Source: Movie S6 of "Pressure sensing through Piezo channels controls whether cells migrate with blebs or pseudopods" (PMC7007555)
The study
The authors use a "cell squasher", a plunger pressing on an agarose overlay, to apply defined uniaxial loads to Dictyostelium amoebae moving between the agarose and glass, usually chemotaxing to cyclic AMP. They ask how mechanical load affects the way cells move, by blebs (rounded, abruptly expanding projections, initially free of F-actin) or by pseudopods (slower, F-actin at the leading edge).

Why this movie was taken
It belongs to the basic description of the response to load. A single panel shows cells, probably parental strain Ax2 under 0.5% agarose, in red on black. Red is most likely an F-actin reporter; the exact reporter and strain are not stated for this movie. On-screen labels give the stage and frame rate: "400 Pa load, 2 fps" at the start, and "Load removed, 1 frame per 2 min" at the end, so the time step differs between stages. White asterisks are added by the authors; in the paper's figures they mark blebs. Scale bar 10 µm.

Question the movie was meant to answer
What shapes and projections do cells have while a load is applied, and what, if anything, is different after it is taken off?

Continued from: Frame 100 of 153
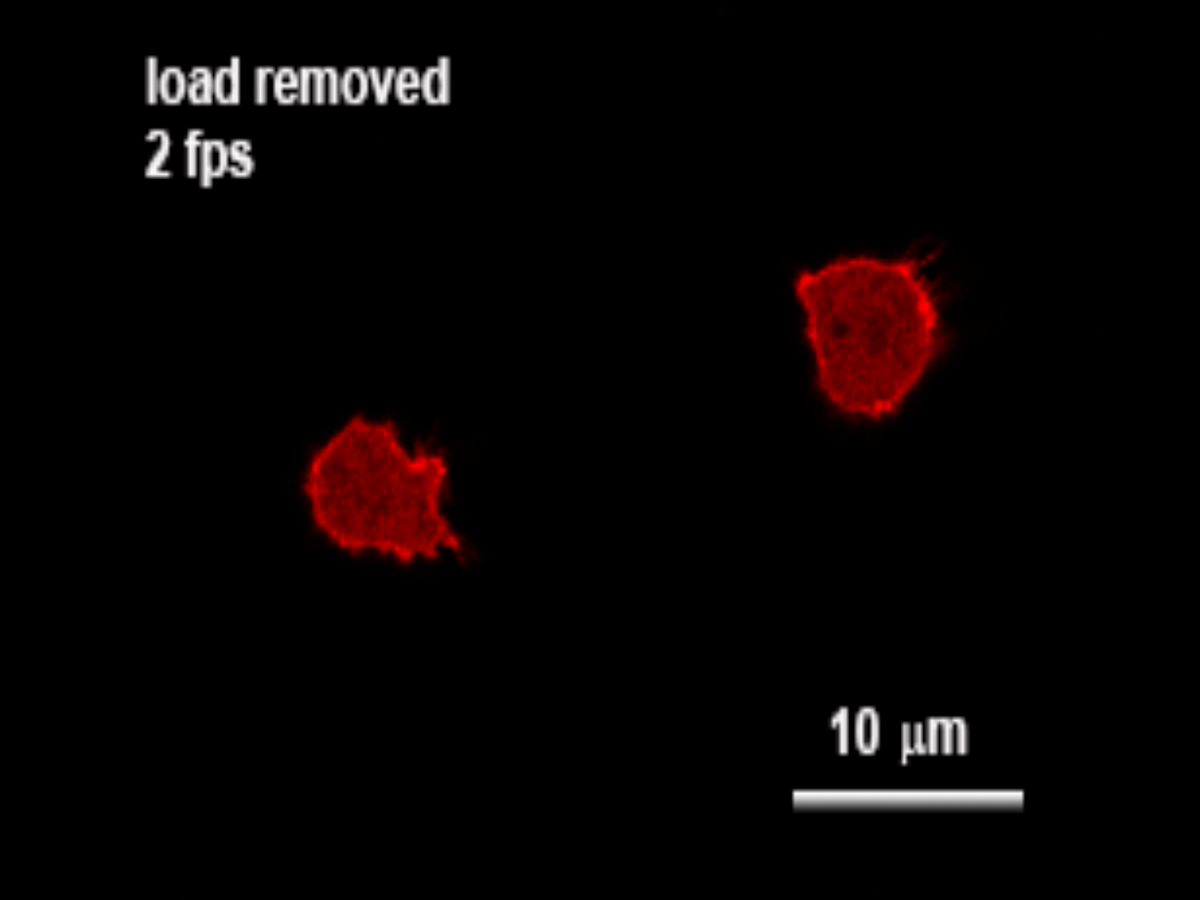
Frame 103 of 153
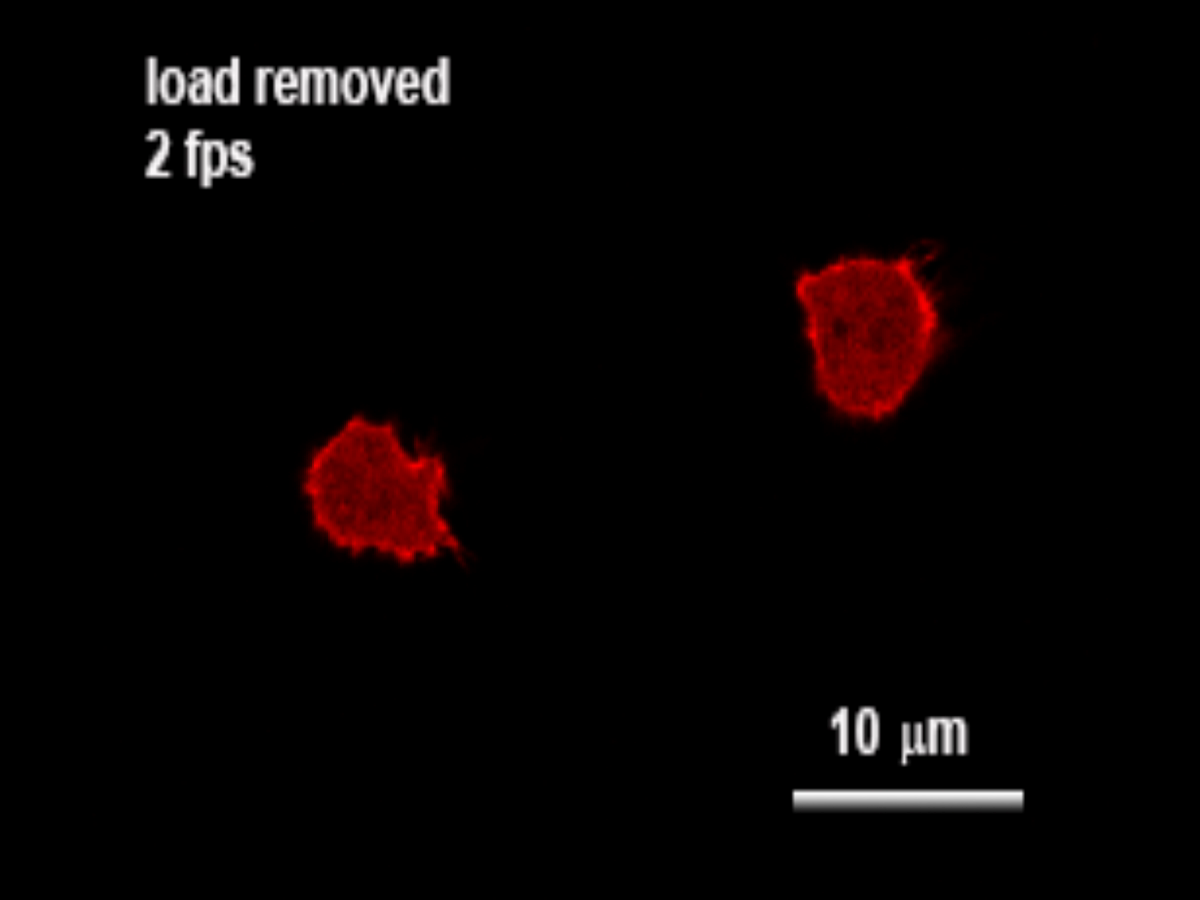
Both cells hold their cortex and position over these 1.5 s, and little rearranges. The upper cell's dark spot, probably a vacuole, is still visible at the end, so the plane is roughly constant. The looped thread at the top of its tuft keeps its shape, as it did before the brief visit to a higher level. It has stayed closed for about 5 s, so this bent bundle is neither straightening nor being taken back into the cortex at any visible rate, while the threads below it remain hazy.

In the lower cell, the wall of the flap that was once a ring becomes slightly more ragged, with faint hairs still at its edge. It neither closes nor moves inward, which again fits a ruffle better than an endocytic cup, though the change is barely above flicker. The pointed corner keeps its threads. No dim, rounded bulge appears, so I see no new bleb, and no broad pseudopod forms either.

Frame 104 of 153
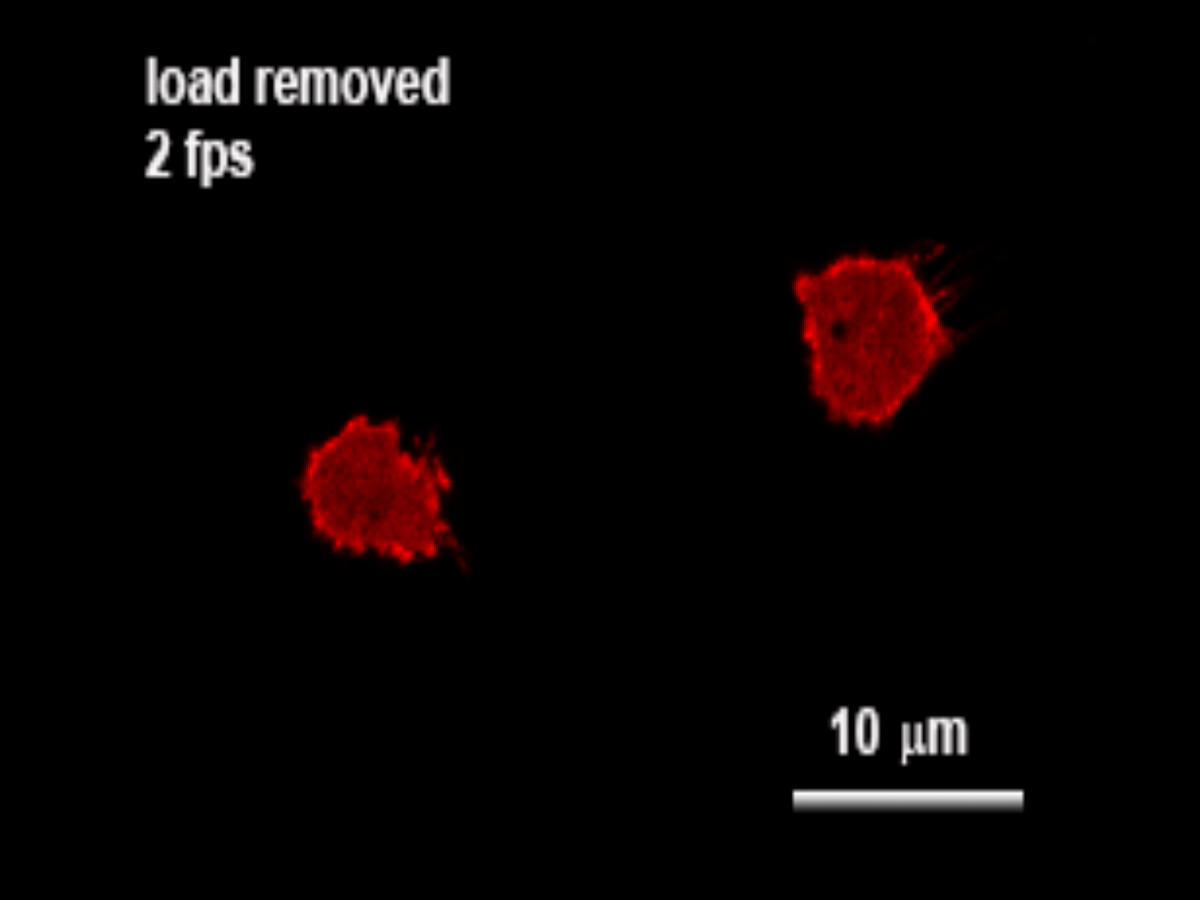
The cells probably do not grow new projections in this half second. The view most likely steps down toward the glass, revealing actin threads already there. Several roughly parallel threads, the faintest about 3 µm long, sharpen together along one flank of the upper cell, and a hazy patch lower on that flank becomes a reporter-rich corner bearing its own thread. That haze suggests the corner already existed just out of focus. The dark probable vacuole also sharpens, and both outlines become slightly broader and spikier, as expected lower in a domed cell.

The upper cell's looped thread now breaks into separate bright spots, so it probably runs obliquely through the plane. The wall of the lower cell's flap breaks into separate spots and spikes, perhaps threads beneath or within a ruffle. The straight threads could be adhering filopodia or retraction fibres. I see no clear bleb or advance.

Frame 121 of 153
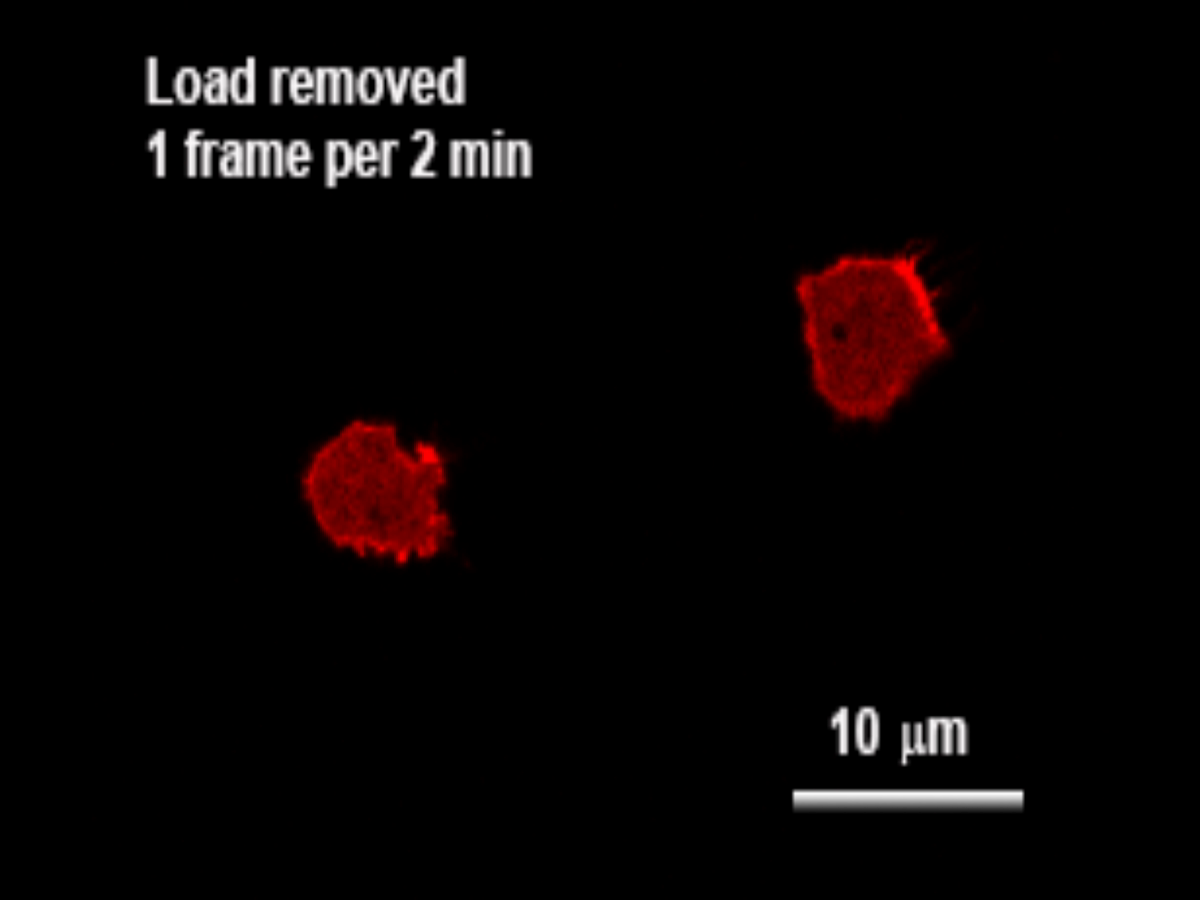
Both cells concentrate actin on the flank that bears their threads. Over about 8 s, the upper cell's rim there thickens steadily into a reporter-rich band, while its opposite rim stays thin. The dark probable vacuole remains visible throughout, so a focus change is unlikely to explain this one-sided gain. In the lower cell, the scattered spots and spikes beside the notch join the body and, late in the interval, condense into a knob about 1 µm wide. Actin probably assembles locally under the membrane, although cortical contraction could also compact existing filaments. This fits a ruffle folding up better than one opening out, as I had suggested.

The shared side again hints at a common cue, but neither flank advances: it could be a future front or a tethered, contracting edge. I see no clear bleb. The label now gives one frame per 2 min, yet the outlines match the last fast frames, so little time has probably elapsed.

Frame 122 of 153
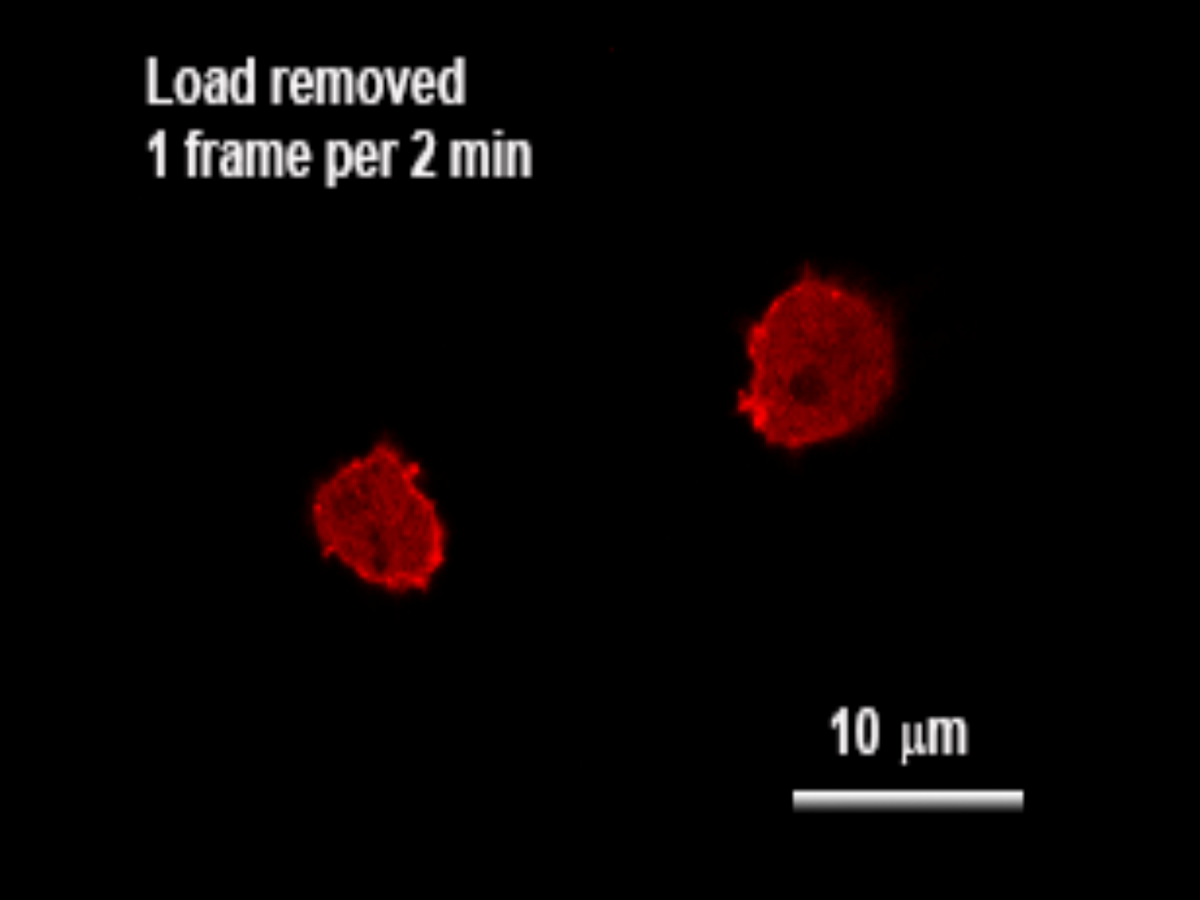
Across the change to slow recording, the upper cell has reversed the asymmetry of its actin cortex and shifted its body about 2 µm away from its former thread-bearing flank. The label gives 2 min per frame, but the earlier frame still belonged to the fast series, so the true gap is uncertain. The thick reporter band is gone, leaving a smooth, dim margin with very faint streaks beyond it, while the opposite side now carries reporter-rich knobs up to about 1 µm long. Actin has probably been dismantled on one flank and assembled on the other, although the dim margin may also be slightly out of focus. This makes the threaded side a retracting, tethered edge rather than the future front I considered.

The lower cell closes its notch and becomes a more compact oval with short spikes. Both cells also shift about 1 µm in a shared direction, possibly stage or sample drift, so only the upper cell's extra displacement suggests real movement. That difference weakens the idea of a common cue. I see no clear bleb, but blebs lasting seconds would be missed at this interval, and the knobs could be small pseudopods or ruffles.

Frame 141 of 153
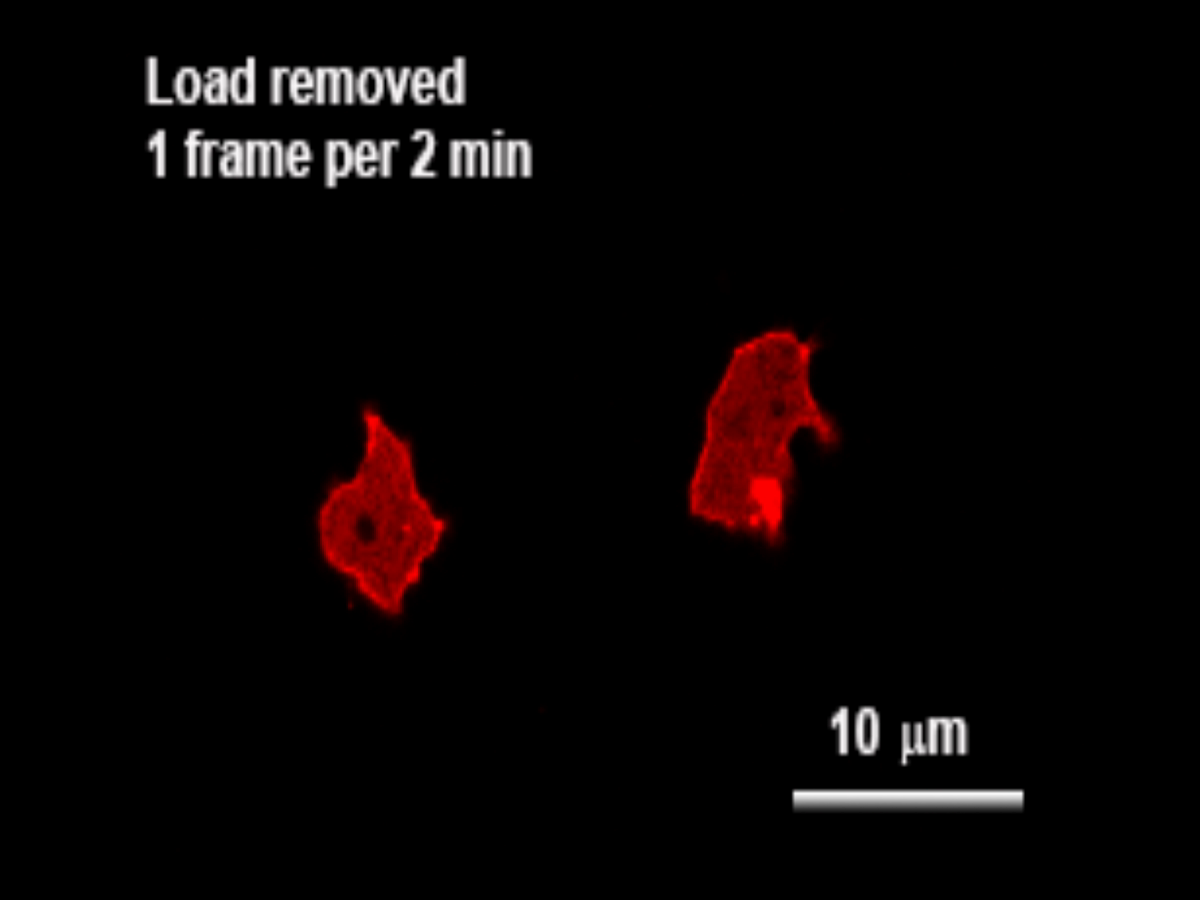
With the load off, the upper cell breaks its rounded symmetry and starts to crawl, driven by actin-rich pseudopods. Over about 38 min, if the label applies to every frame, reporter-rich knobs and lobes come and go mainly on the flank opposite its former threads. The cell then elongates into a forked front with bright tips, and finally into a broad lobe with a dense actin patch at one corner, perhaps a ruffle or cup. Its body shifts about 4 µm, supporting that side as the front. Actin probably pushes the membrane there while the rear is drawn in, but the side arm suggests polarity is still unstable.

The lower cell changes spikes and knobs all round, then grows a tapered point about 3 µm long, with little net movement. I see no clear bleb, though this interval would miss short-lived ones.

Sharp dark discs appear intermittently in both cells, probably contractile vacuoles filling and emptying, while the upper cell's more persistent dim patch is probably its nucleus.

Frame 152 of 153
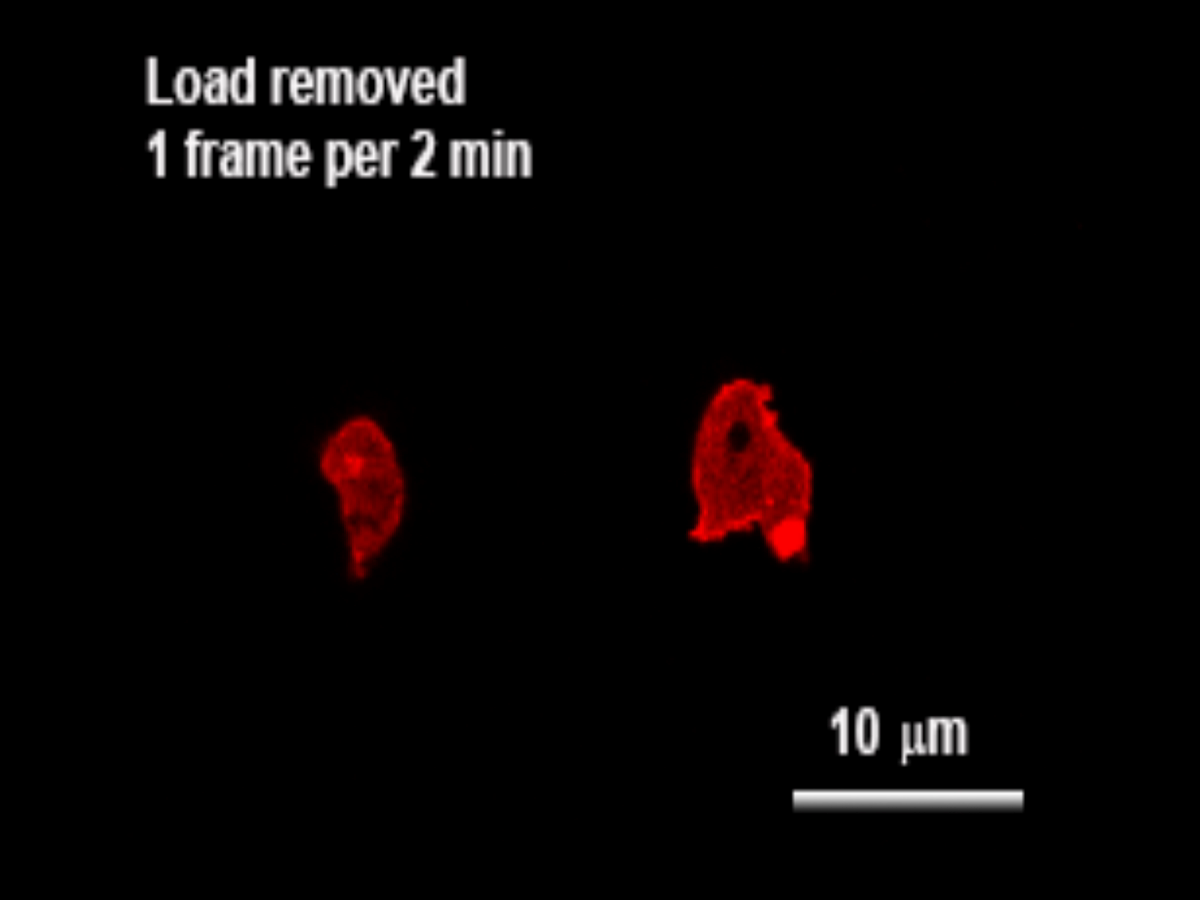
The unloaded upper cell keeps remaking its front with actin-rich pseudopods. Over about 22 min it bends toward the lower cell, splits into competing lobes, then builds one broad, reporter-dense lobe on the far side. Dim cytoplasm later fills much of that lobe while reporter concentrates at one corner. Actin appearing before cytoplasm is the reverse of a bleb. The opposite end stays mostly smooth and withdraws about 2 µm, so this cell has a persistent rear but a wandering front, perhaps because no steady cue guides it.

The lower cell stretches to about 10 µm with reporter at both ends, switches to side knobs, then shortens to a small, tapered, dimmer form. Because its neighbour stays sharp, it has probably rounded or partly lifted from the glass.

The upper cell's dark disc lasts about 10 min, widening from about 1 to 1.5 µm. It is much darker than the dim patch I took for the nucleus and as dark as the earlier discs, so it is probably fluid-filled. Contractile vacuoles usually empty within about 2 min even in water (PMC7262877), so repeated refilling or a large endosome is likelier than one slow filling. I see no clear bleb, but brief ones would be missed.

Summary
A Dictyostelium amoeba changes shape through the balance between its contractile actin cortex, internal pressure and actin polymerisation. Under 400 Pa (frames 1-43, about 21 s), both cells are rounded and hold their position. Small blebs inflate in the first few seconds, then rounded projections give way to pointed, actin-rich ones and filopodia-like threads, so actin still turns over without producing an advance.

On unloading (frame 44), outlines persist for about half a second; then the lower cell's flank withdraws and its footprint is about a fifth smaller by frame 52. Meanwhile the focus fails and a background speck slides past at about 5 µm/s, probably with the overlay or fluid, while both cells stay put. Fine strands then appear on the flanks facing the slide, roughly parallel to it, probably as tethers. For the remaining fast frames (nominally about 40 s after unloading) the cells remodel threads, ruffles and cortex without crawling.

Over roughly the next hour at 2 min per frame (frames 122-152), the upper cell breaks symmetry, builds actin-rich pseudopods and ends about 7 µm from its starting position, allowing for a shared shift of about 1 µm at the change of recording. Its front stays unstable. The lower cell changes shape repeatedly but ends near its starting point. The gap at that change is unknown, so these times are approximate.

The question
The movie answers this partly. Under load, cells are rounded and stationary, with small knobs around their edges that the authors probably mark as blebs (frame 1). Most already contain actin reporter. I saw three bleb onsets, two in frame 4 and one at about frame 9. Each was dim, inflated outside an intact rim and began within about a second. The authors mark one (frame 5), and another became a pointed, actin-rich projection (frame 23). After unloading, compact shapes without a leading pseudopod outlast the load by tens of seconds. Elongation and pseudopods, with crawling by the upper cell, follow over minutes (frames 122-152), so recovery appears slow.

The movie cannot show that blebbing stopped, because 2 min intervals would miss brief blebs, although none was clear in the fast frames after unloading. With two cells and no frames before loading, it also cannot show that load caused the initial shape. The paper's Movie 7, in which a cell elongated before loading is rounder and blebs minutes after load is applied, supports that cause without proving it here.

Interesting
The upper cell's thread-bearing flank first gains actin (frame 121), then loses it as the body moves away (frame 122). Because its strands roughly follow the slide after unloading (frames 58-64), a mechanical pull may have helped choose the rear. I have low confidence, from one cell. Imaging myosin II and a membrane marker, sliding the overlay in a chosen direction, and cutting threads by laser would test this.

The in-focus footprints shrink between loading and the end (frames 1 and 152), by about a third in the upper cell and more than half in the lower. They may thicken as confinement eases, or lift off the glass. I am moderately confident of the smaller footprint, but not of its cause, because the focal plane varies. Z-stacks with a volume dye and interference reflection imaging would separate these explanations.

The upper cell carries a compact, very bright actin patch at one corner of its lobe (frame 152), which is gone from that corner in the next frame, 2 min later. It could be a macropinocytic cup, a ruffle or a stalled protrusion. The patch is clear, but its identity is uncertain. Fast imaging with a PIP3 reporter and fluorescent dextran would show whether it forms a cup and takes up fluid.

